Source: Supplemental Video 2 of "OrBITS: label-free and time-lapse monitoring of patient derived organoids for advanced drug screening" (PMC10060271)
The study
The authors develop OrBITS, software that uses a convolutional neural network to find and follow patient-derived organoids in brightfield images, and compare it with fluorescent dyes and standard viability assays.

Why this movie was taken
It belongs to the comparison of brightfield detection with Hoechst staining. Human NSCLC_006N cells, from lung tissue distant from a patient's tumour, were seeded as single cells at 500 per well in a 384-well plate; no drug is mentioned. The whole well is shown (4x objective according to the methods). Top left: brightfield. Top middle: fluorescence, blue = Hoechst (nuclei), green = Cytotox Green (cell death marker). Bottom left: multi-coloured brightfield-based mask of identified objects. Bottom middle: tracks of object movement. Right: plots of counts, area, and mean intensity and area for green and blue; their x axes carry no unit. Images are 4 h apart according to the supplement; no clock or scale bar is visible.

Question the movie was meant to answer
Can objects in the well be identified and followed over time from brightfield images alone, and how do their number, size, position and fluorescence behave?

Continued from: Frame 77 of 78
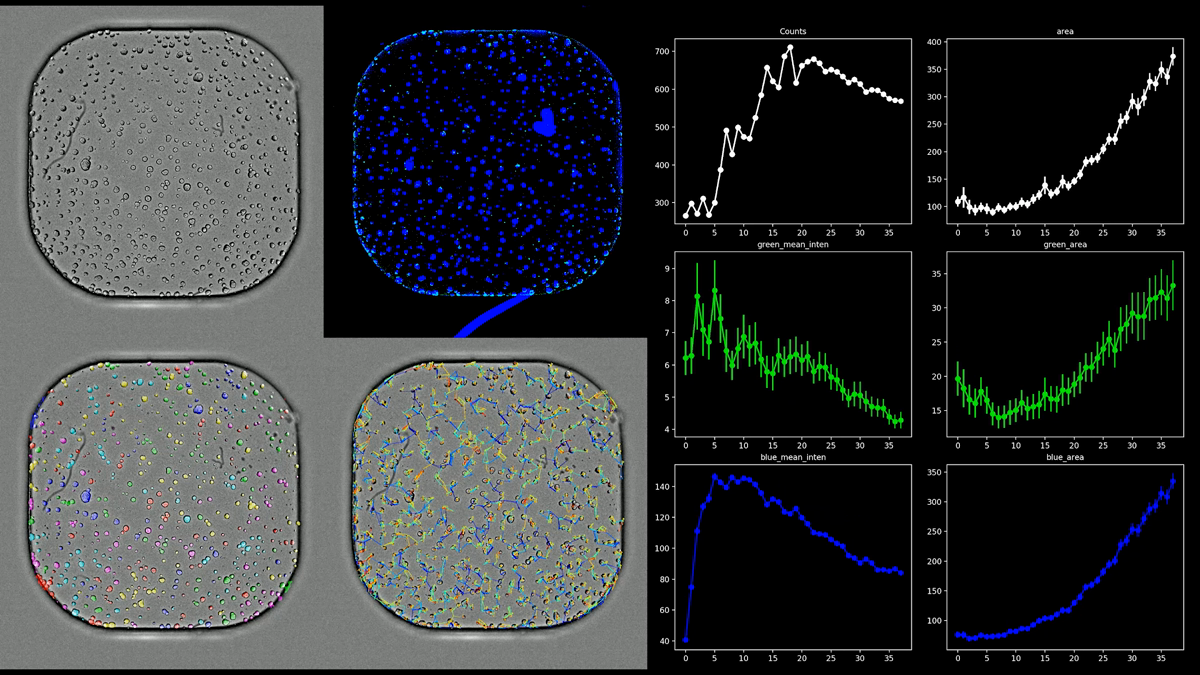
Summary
Dissociated human lung cells probably grow into organoids by dividing while daughters stay attached. Founders hold their positions throughout and enlarge in place, although single divisions are never resolved.

Over the first 20 h, the cells take up Hoechst (mean intensity 40 to 146) without measurable growth. From 20 to 72 h, object counts rise from about 300 to 710, mostly because bodies become detectable: the number of Hoechst points does not rise with them. Sustained enlargement starts near 36 h: mean area rises from 100 to 158 by 84 h and 373 by 148 h. For spheres, volume doubles in about 48 h at first, about 30 h between 84 and 120 h, and about 50 h after 120 h, so growth slows but does not stop. Counts fall to 568 by the end, mainly because neighbours grow into contact, yet total masked area keeps rising.

Mean Cytotox Green intensity falls from a 20 h peak of 8.3 to about 4.2. Once growth is established its area rises more slowly than the objects, so there is no sign of a late death wave.

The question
The movie answers it partly. Brightfield masks find many organoids and yield a consistent growth curve: Hoechst area follows object area (frames 45, 63, 77). Detection of small cells is poor: the mask starts with 266 objects while Hoechst comes to show over 800 points away from the rim, and the count jump by frame 21 is too fast for division. Rim patches make up more than half of masked area at first and still about a sixth at the end, so counts are not cell numbers and early mean area is inflated.

Following individuals fails as drawn. Bodies shift between images by far less than the distance to a neighbour, and stay put even when a loose fibre swings across the well, whereas the early track segments are about as long as the neighbour spacing. The angular tracks are therefore mostly mistaken links; because the bodies are nearly stationary, a shorter linking distance should work. No plot compares brightfield with independent Hoechst counts object by object.

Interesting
1. Many founders grow, rather than the small minority I first expected: about 400 Hoechst-stained bodies lie away from the rim at the end, against 800-900 early points, and growth varies widely between them. This could mean progenitor-rich tissue, but early points exceed the 500 cells seeded, so fragments, clumps or uneven seeding confuse the ratio. Moderate confidence. Test with mixed fluorescently labelled founders and manual counts.

2. Hoechst area times intensity rises about 2.4-fold per object from 36 to 148 h, while estimated spherical volume rises about 7-fold. Limited dye, poor penetration, cell enlargement, flattening or lumens could explain this. The mismatch is fairly certain if intensity is averaged over Hoechst area; the cause is not. Hoechst itself can slow proliferation at tens of nanomolar in other cultured cells (PMC11468280), so it might also contribute to the late slowing. Test with confocal nuclear counts, EdU and re-dosed Hoechst, plus an undyed control.

3. Cytotox Green concentrates at the well rim from the first image to the last, so the pattern is probably set at seeding rather than by late death there. Dead cells, debris or edge fluorescence could supply it. Moderate confidence in the pattern, low in the cause. Test by tracking labelled cells from seeding, comparing rim and centre, with cell-free wells.

